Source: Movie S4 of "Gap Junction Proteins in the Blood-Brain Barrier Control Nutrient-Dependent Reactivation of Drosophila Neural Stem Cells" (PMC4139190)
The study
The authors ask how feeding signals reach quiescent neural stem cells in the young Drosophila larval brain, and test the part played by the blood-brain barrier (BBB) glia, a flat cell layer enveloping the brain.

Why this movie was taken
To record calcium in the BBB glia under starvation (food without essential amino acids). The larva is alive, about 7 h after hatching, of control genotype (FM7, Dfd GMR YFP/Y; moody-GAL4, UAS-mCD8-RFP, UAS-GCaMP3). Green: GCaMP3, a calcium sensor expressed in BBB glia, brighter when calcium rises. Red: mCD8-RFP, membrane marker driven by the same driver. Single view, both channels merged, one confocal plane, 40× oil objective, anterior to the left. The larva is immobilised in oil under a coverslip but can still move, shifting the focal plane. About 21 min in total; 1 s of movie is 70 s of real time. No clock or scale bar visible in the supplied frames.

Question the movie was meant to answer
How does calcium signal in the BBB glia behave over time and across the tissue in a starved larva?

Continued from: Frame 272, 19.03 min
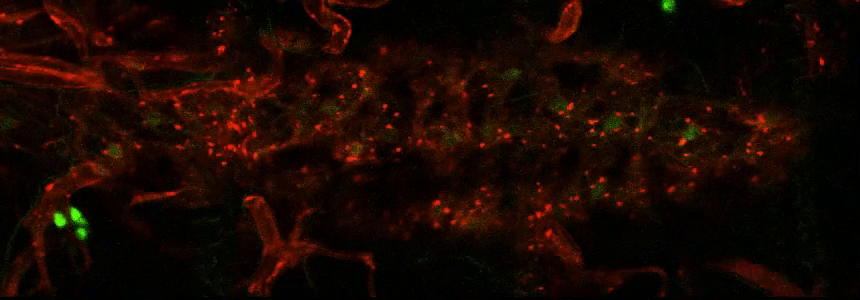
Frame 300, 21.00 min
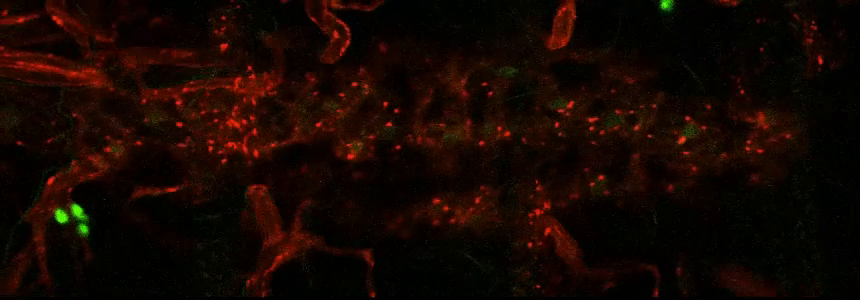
The starved barrier glia end the film near rest: no cell shows a clear calcium transient in these last two minutes, and nothing spreads along the cord. In the posterior glia, GCaMP3 in the compact spots weakens slightly by 19.67 min and then stays about level. The diffuse RFP between puncta also fades by 21.00 min, so a small change of depth or bleaching explains this as well as falling calcium. When movement smears the cord at 20.37 min, the spots smear with their RFP puncta and return beside the same ones, again fitting resting sensor in thick, probably perinuclear cytoplasm.

Over the whole film, glial calcium under starvation rises mostly in groups of neighbouring cells. The front patch, the mesh ahead of it and the anterior nerve-sheath cell tend to fire together, as do the posterior glia, the cord's side and the rear mid-cord, but the two ends seldom agree. A broad shared fall near 13 min is the main exception. Stores can evidently still release, and coupling or local triggers probably link neighbours without synchronising the whole sheet. GCaMP3 also loses more than half its starting brightness, so bleaching of the sensor, or lower resting calcium, underlies the quieter ending.

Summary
Subperineurial glia seal the larval nerve cord from hemolymph; from other work, surface glia relay feeding signals to quiescent neural stem cells through insulin-like peptides (PMC3087489). In this starved larva, the glia raised calcium repeatedly, mostly in groups of neighbouring cells. The strongest events were a nearly threefold pulse in an anterior nerve-sheath cell at 0.84 min and a brief mid-cord transient, at 2.11 min and near baseline by 2.39 min, probably in one cell. The sheath cell pulsed again near 2.4, 2.9, 4.0, 4.5, 6.0, 7.0, 9.0 and 12.6 min. A front-half patch rose near 2.7, 4.5, 7.05, 8.85 and 12.5 min, often with the mesh ahead of it. The posterior glia rose near 0.6, 1.2, 1.9, 3.8, 6.3, 7.6, 10.2, 11.3, 12.75 and 14.1 min, often with the cord's side and rear mid-cord. Calcium probably leaves internal stores and is pumped back, though this was not tested. After about 15 min only small changes remained. GCaMP3 ended at less than half its starting brightness in most of the cord, and it also faded in the nerves, where RFP lost only about a quarter, so sensor bleaching or lower resting calcium probably contributes.

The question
Under starvation, glial calcium fluctuates without a fixed rhythm, and coordination is regional. Front, forward and sheath glia tend to rise together (4.5, 7.0 and 12.5 min), as do posterior, side and rear mid-cord glia (7.6, 10.2 and 11.3 min), but the two ends are essentially uncorrelated. The exception is a decline across nearly the whole cord from about 12.7 to 13.3 min, in a steady plane. No clear wave crosses the sheet. In the fed larva filmed for the same study (Movie S1), all regions rise and fall together, so the starved sheet looks less coordinated. The movie answers the question partly: movement and one optical plane hide or mimic activity, and one larva per condition cannot establish that starvation is the cause.

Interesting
1. The nerve-sheath cell pulses many times without losing its outline, and several pulses coincide with front-half rises (4.5, 7.0, 9.0 and 12.6 min). Barrier glia of nerve and cord may share a trigger or be coupled. Confidence is moderate. Innexin knockdown, or stimulating one cell while recording the other, would test this.

2. The sheet behaves as a front and a posterior group. Coupling may persist locally while long-range coordination fails, or each end may receive its own input. Confidence is moderate, since shared movement could add to local agreement. Volumetric imaging mapped to single-cell clones, with a calcium-insensitive cytosolic marker, in fed and starved larvae, would help.

3. The mid-cord patch cleared calcium within about half a minute at 2.11 to 2.39 min, the front-half patch in roughly a minute after 7.05 min. Glia may differ in store release or pumping. Confidence is low to moderate, from few events. Faster imaging, with IP3 receptor or SERCA knockdown in the glia, would test this.

